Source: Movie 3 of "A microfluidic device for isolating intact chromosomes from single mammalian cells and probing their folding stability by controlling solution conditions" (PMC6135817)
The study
The authors burst single M-phase mouse cells by osmotic shock in micropockets of a PDMS microfluidic device, attach single chromosomes to antibody-coated microspheres held by optical tweezers, and examine how the chromosomes behave in different solutions.

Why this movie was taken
It documents the handling of a chromosome from a mouse embryonic stem (ES) cell in Triton X solution with no added salt. The cells express MBD-RFP, which binds methylated DNA, concentrated near the centromere; anti-RFP microspheres (6 µm diameter) grip the chromosome there. The microsphere is moved relative to the solution with optical tweezers. Greyscale fluorescence, single panel; the dye is not stated for this movie, but the Triton X solution contains the DNA dye YO-PRO-1, and microspheres are visible by autofluorescence in the paper's similar images. Real-time playback; no clock or scale bar is visible in the frames supplied, and the frame interval is not stated.

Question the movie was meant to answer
What happens, if anything, to the shape and length of an ES cell chromosome when it is dragged through solution without salt?

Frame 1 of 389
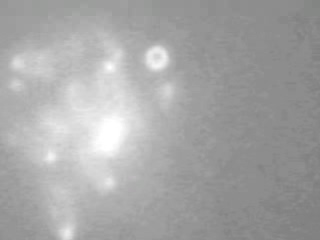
The system is a mitotic chromosome taken from a burst mouse ES cell: a long DNA molecule per chromatid, wrapped on histones and, as known from other work, folded into loops by condensin and topoisomerase II. Positive ions normally screen the repulsion between DNA phosphates and help keep this structure compact. With no added salt, that screening is weak, so the chromatin should swell and soften while its protein links and DNA continuity still hold it together. Most mouse chromosomes have the centromere near one end, so a microsphere gripping MBD-RFP on the methylated DNA there leaves the arms free to trail. Dragging it tests whether fluid friction can unfold them.

At present the chromosome shows no clear stretching. The ring is probably the antibody-coated 6 µm microsphere, and the faint, elongated body just beside it, roughly one microsphere diameter long, may be its attached chromosome, though a visible link is missing. Nearby, a very bright mass sits in diffuse haze with several spots, some with faint tails; this is probably chromatin and other material released from the cell, partly spread in the salt-free solution. Out-of-focus light contributes to the haze, so it cannot by itself establish decondensation.

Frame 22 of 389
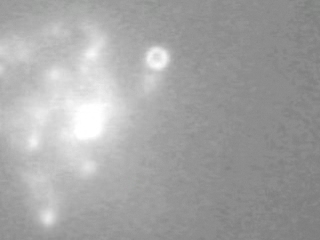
The optical trap is holding the microsphere while solution begins to move past it. The sphere stays put as the released cell material, its bright mass and spots keeping roughly the same spacing, shifts together by about one sphere diameter. This shared drift points to relative movement of sphere and solution, not to active or diffusive spreading of chromatin.

The faint body drifts the same way, covering about four-fifths of the distance, and closes the gap of about half a diameter until it meets the sphere's edge, trailing away at a slant. This looks as much like a sphere being brought up to a free chromosome as like a chromosome swinging on a slack tether; in the paper's Movie 4 a sphere meets its chromosome in just this way before gripping it. Slower fluid at another depth could explain its small lag, so attachment is not yet shown. Contact with the antibody-coated surface is what would let MBD-RFP be gripped. The body remains about one sphere diameter long, so the weak flow has moved and turned it without clear extension. Spots in the released mass blur and smear, but defocus could explain that.

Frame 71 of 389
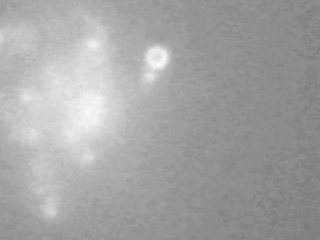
The chromosome now behaves like a body tethered to the microsphere. Its bright near end stays against the sphere's edge from shortly after the last note, while the released cell material sways one way and then back by a fraction of a sphere diameter. On the return sway the body swings the same way, pivoting around the sphere without being carried off. This strengthens the case for attachment, probably through MBD-RFP near the centromere, though the link itself is unresolved.

The body now shows a compact bright part next to the sphere and a fainter tail. Dense pericentromeric chromatin at the held end could explain this, but so could a tilted chromosome whose far arm is out of focus. Its total length remains about one sphere diameter, so the weak, reversing flow has not visibly unfolded it.

The released mass dims early, then stays steady as the chromosome sharpens; a change of focal plane explains this better than sudden decondensation.

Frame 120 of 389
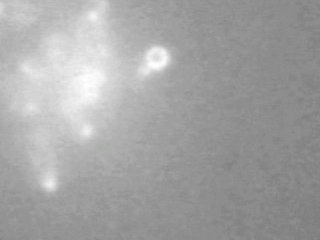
The chromosome stays held at the microsphere and pivots as solution passes, which further strengthens the case for attachment. The released cell material drifts by slightly more than one sphere diameter, mostly in the first two-thirds of the interval, then nearly stops. Meanwhile the chromosome's near end remains at the sphere's edge and swings only about 20–25° in the same direction. It has not turned fully downstream, probably because the flow was brief and weak, or because the grip restricts its rotation.

The chromosome shows no clear extension and still reaches about one sphere diameter or less, so its folding links have probably borne little tension. After the drift stops, it keeps roughly its new angle without visible recoil, which suggests that drag reoriented it rather than stretching it elastically. Its compact bright part now blends into a faint taper, so the earlier contrast may reflect tilt or focus more than a fixed dense centromeric region. The released chromatin keeps its spot spacing, so it is not visibly spreading.

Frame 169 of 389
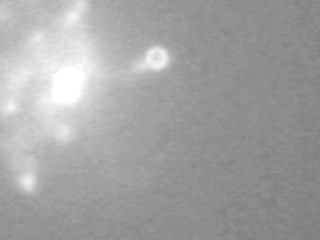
The chromosome is again being combed downstream by moving solution, and it may now be starting to lengthen. Released cell material barely moves at first, then speeds away from the held microsphere, covering about one sphere diameter, mostly in the final third. As it speeds up, the chromosome keeps its near end at the sphere and swings about 20° toward the flow direction. This matching onset supports drag on a tethered body more than random pivoting.

The chromosome narrows into a faint tail that may reach about one and a half sphere diameters, against roughly one before. If real, weakly screened chromatin is probably yielding as the pull rises, with loops or slack in the far arm drawn out first. However, the tip fades into the haze, and an arm rotating into the focal plane would also look longer.

The released mass brightens abruptly before the flow resumes, with some spots sharpening and others blurring, so refocusing explains this better than compaction.

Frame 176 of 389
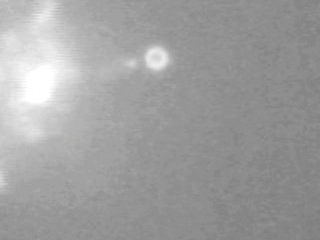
The chromosome is now yielding to drag, and its folded chromatin is probably being drawn out next to the grip. As the flow accelerates, the released material moves about one and a third sphere diameters past the held microsphere. The chromosome's bright part leaves the sphere's edge, opening a dim gap of roughly a third of a diameter, and turns further downstream.

This bright part moves at only about a third of the released material's speed, which suggests that a thin, too-faint chromatin strand still restrains it. Detachment, with slower fluid at its depth, is not excluded. If the strand is real, compact chromatin remains as a knot while weakly linked loops beside it unfold, thinning the DNA signal. The knot's separation weakens the earlier idea that the bright part marks the gripped pericentromere. A faint tail also reaches about two diameters from the sphere's edge, strengthening the case for lengthening, although its tip merges with haze.

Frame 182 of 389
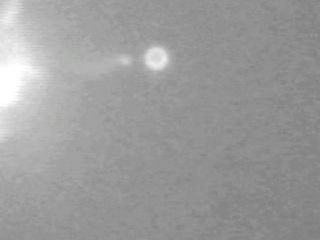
The chromosome is lengthening along the flow, and its far chromatin appears to unfold faster than the strand next to the grip. The released material sweeps about one and a third sphere diameters past the held microsphere at a nearly steady speed. The bright knot retreats only about a quarter of a diameter, roughly a fifth of that distance against a third before, which suggests that the unseen strand is taut and resisting. The gap widens to about half a diameter, and the knot swings almost into line with the flow.

Beyond the knot, the chromosome trails a broad, faint tail reaching about three diameters from the sphere, against two before. Probably, poorly screened loops there are paying out while the knot's condensin or other protein links still hold. A rigid, detached body would not draw out this way, so tethered stretching gains support. However, the receding haze also uncovers more of the tail, so its growth may be overestimated. Its breadth suggests swollen chromatin, though defocus could also broaden it.

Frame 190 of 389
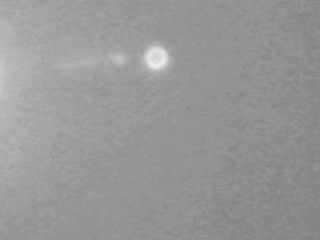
The chromosome keeps lengthening along the flow, and its bright knot may itself be starting to loosen. The released cell material sweeps on by at least one and a half sphere diameters until only its haze remains, while the knot creeps steadily about a third of a diameter. This widens the gap beside the sphere to roughly three-quarters of a diameter, suggesting that the unseen strand still resists while slowly paying out chromatin. The knot grows dimmer and slightly longer along the flow, as if some of its folds are opening, although focus could contribute.

The tail narrows, straightens and now reaches nearly four diameters from the sphere, a little over 20 µm. It lags far behind the departing haze and keeps a visible end, so it is very probably part of the held chromosome, easing the earlier doubt about its tip. Its narrowing suggests that drag is aligning swollen loops rather than only unfolding new ones. Nothing visibly snaps, so some DNA or protein links probably still hold.

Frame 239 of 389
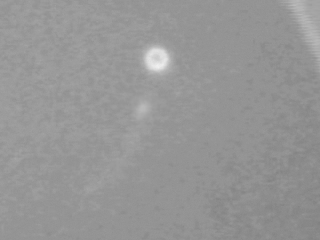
The chromosome now behaves like an elastic, flexible fibre: it stretches, partly recoils, then stretches again in a new direction. At first drag keeps drawing it out, until its tail reaches about five sphere diameters (roughly 30 µm) and the knot sits about one diameter off the sphere's edge. The tail then shortens to about four diameters as the knot moves back by about a third of a diameter and the tip hooks sideways, as expected if the drag eased. The knot's return toward the sphere is hard to explain for a detached body, so an unseen chromatin strand is now very likely. Probably intact protein links and the entropy of the swollen loops supply the recoil.

The drag direction then turns by roughly 70–90°. A straight edge, probably the PDMS wall of the micropocket, slides into view at roughly half a sphere diameter per frame, about twice the speed of the released material during the first stretch. The knot swings round first and the faint tail trails in a curve, showing a soft arm. Under this faster drag the chromosome ends near five and a half diameters, its longest so far, with the gap beyond one diameter, so the strand next to the grip is stretching too. The knot stays compact, weakening the earlier suggestion that it was loosening.

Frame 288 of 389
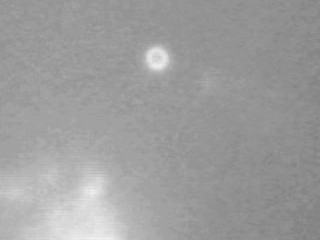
The chromosome relaxes when the dragging pauses and stretches again when it resumes, like a soft, hinged tether. The pocket wall stands still beside the sphere for about ten frames, and over that pause the knot draws in from about one and three-quarters to one and a quarter sphere diameters off the sphere's edge while the tail shortens to about five diameters. The pocket is not moving, so this is probably a true recoil, driven by chromatin entropy and surviving protein links, although slight residual flow cannot be excluded.

The wall then slides away and the knot swings nearly a quarter turn, with the faint tail hooked and lagging behind it. The released cell material reappears, so the sphere is passing back near the burst cell. It rushes by at about half a diameter per frame, and the knot is pulled to a little over two diameters off the sphere's edge, its farthest yet. The strand beside the grip therefore stretches further under renewed drag, probably as more of its loops open while other links hold.

The material then stops as well, and the knot eases back by roughly a third of a diameter, a second recoil at a pause. The tail is barely visible but still points away from the sphere beyond the knot, bending to one side, to roughly five and a half diameters in all. In the last frames the knot blurs as movement is about to resume. There is no sign of release from the sphere.

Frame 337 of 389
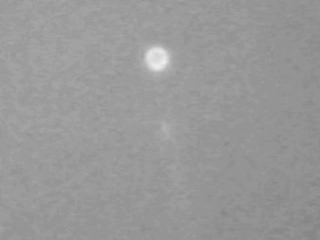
The chromosome swings round into the new drag direction, stretches further beside the grip than at any earlier point, and then partly recoils. The knot turns about 60°, mostly early, and moves from nearly two sphere diameters off the sphere's edge to a little over three (about 19 µm). The knot leads the turn while the tail lags to one side, then comes to trail beyond it in nearly the same line, as a soft fibre held at one end should.

The released material leaves at about half a diameter per frame, no faster than in the previous pull, yet the knot goes about one diameter further. The strand has therefore probably become easier to extend, as if loops opened earlier had not all refolded. A longer or later, stronger pull could also explain it, because once the material has gone the flow cannot be checked. The knot then creeps back to about two and a half diameters while holding its direction, as an elastic strand would if drag eased.

The knot stays recognisable though faint, so its links probably resist unfolding better than the strand beside it. At fullest stretch the faint tail reaches about six and a half diameters, close to 40 µm. Nothing visibly breaks or releases.

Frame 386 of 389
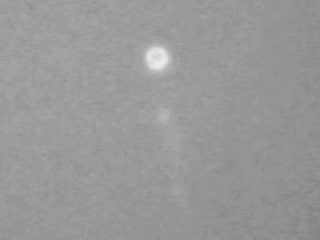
The chromosome keeps recoiling without letting go, mostly early and then at a slowing creep, like an elastic strand settling toward a new balance with weaker drag. The knot moves from about two and a half sphere diameters off the sphere's edge to just under two (about 12 µm), holding nearly the same direction. The tail also seems to draw in, from at least six diameters to roughly five or six, with a faint clump near its end. The knot's brief fading and sharp return look like refocusing, not unfolding and refolding.

The knot and tail retract together, so the shortening probably involves most of the fibre, driven by chromatin entropy and surviving protein links. Yet the chromosome remains several times its starting length, while its nearly straight tail suggests that some drag persists. The remaining extension could therefore be residual tension or permanently opened loops; without visible full rest, the movie cannot separate them. The compact knot shows that unfolding remains uneven.

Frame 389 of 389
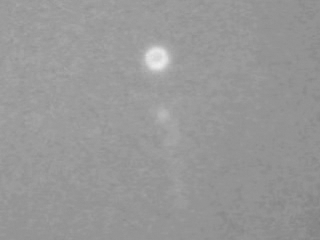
The chromosome does not visibly change over these last three frames. The knot stays just under two sphere diameters off the sphere's edge, and any further inward movement is close to the flicker between frames. The tail still trails to roughly five or six diameters, and small differences in its patchiness are too faint to count as folding or unfolding. So short an interval cannot show whether recoil has finished, only that the strand beside the grip still holds.

The movie therefore ends with the ES chromosome attached and about 30–35 µm long, against roughly 6 µm at first. Without salt, weakly screened chromatin yields to fluid drag, unevenly and with partial recoil, while the DNA and probably some protein links keep it in one piece. How much of the extension is permanent remains open, because earlier pauses in the drag were too brief for recoil to finish. This movie alone cannot assign the softness to missing salt. The paper's Movie 4 supplies the comparison: an ES chromosome dragged in 100 mM KCl stays about one and a half sphere diameters long, with its bright end still against the sphere.

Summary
A mitotic chromosome is DNA wrapped on histones and, as known from other work, folded into loops by condensin; positive ions screen repulsion along the DNA. This ES cell chromosome, in solution without added salt, is probably gripped near its centromere through MBD-RFP, a type of probe that marks pericentromeric DNA in mouse ES cells [PMC4050349]. No clock is shown, so times are frame numbers. The body drifts up to the sphere by about frame 28 and, up to about frame 120, stays roughly one microsphere diameter (6 µm) long, pivoting there in weak flow. As flow strengthens (frames 169–190), a compact knot leaves the sphere's edge and a faint tail is drawn out to nearly four diameters. Between frames 190 and 337 the chromosome lengthens, partly recoils and swings round as the drag pauses and turns, the knot reaching just over three diameters from the sphere and the tail about six and a half. It then recoils, ending at frame 389 still attached, about 30–35 µm long. Poorly screened chromatin probably yields to drag while DNA and surviving protein links hold it together.

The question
The chromosome lengthens greatly and unevenly when dragged: it is compact at frame 120, has a gap and tail by frame 182, and at frame 389 extends five to six sphere diameters, against about one at first. It is partly elastic: the knot draws in while the pocket wall stands still (about frames 242–252) and again while the released material stands still (about 277–287), and it shortens slowly from about 313 to 386. These pauses are too brief for recoil to finish, so permanent unfolding cannot be separated from residual tension. Lengths are approximate, because the tail is faint, the strand beside the sphere is never clearly seen, and focus varies. The movie has no salted comparison of its own, but in the paper's Movie 4 an ES chromosome dragged in 100 mM KCl stays about one and a half sphere diameters long. Together they support missing salt as the cause, with one chromosome in each.

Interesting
1. A compact knot persists while chromatin on both sides extends (frames 182–389). It could be a region rich in condensin or other links, a tangle, or pericentromeric heterochromatin partly pulled off the grip. The last gains some support from Movie 4, where the chromosome's bright end is the end that meets and stays on the sphere. I am fairly sure the knot persists, but unsure of its identity. Imaging MBD-RFP and labelled condensin separately, then adding protease or topoisomerase II, would test this.

2. The strand between sphere and knot stretches and recoils yet stays almost invisible. It may be a few chromatin fibres, or DNA stripped of histones, beside the centromere. In human mitotic chromosomes the centromere is about ten times softer than the whole chromosome [PMC13658011], so yielding next to a centromeric grip is plausible. The tether is very likely; its composition is a guess. Labelled histone H2B with a brighter DNA dye, and force measured from sphere displacement in the trap, would help.

3. Successive pulls draw the knot further (about 1.3, 1.7, 2.2 and 3.1 diameters off the sphere's edge). The last three pulls run at similar speed where a wall or the released material gauges the flow, about twice that of the first. This suggests that some loops stay open after each pull, but pull lengths differ and the flow is unseen after about frame 292. The late, slowing recoil (frames 337–389) could equally be viscoelastic relaxation or weakening flow. My confidence in any one is low. Repeating equal pulls, stopping flow completely while tracking length, then restoring magnesium or salt would separate them.

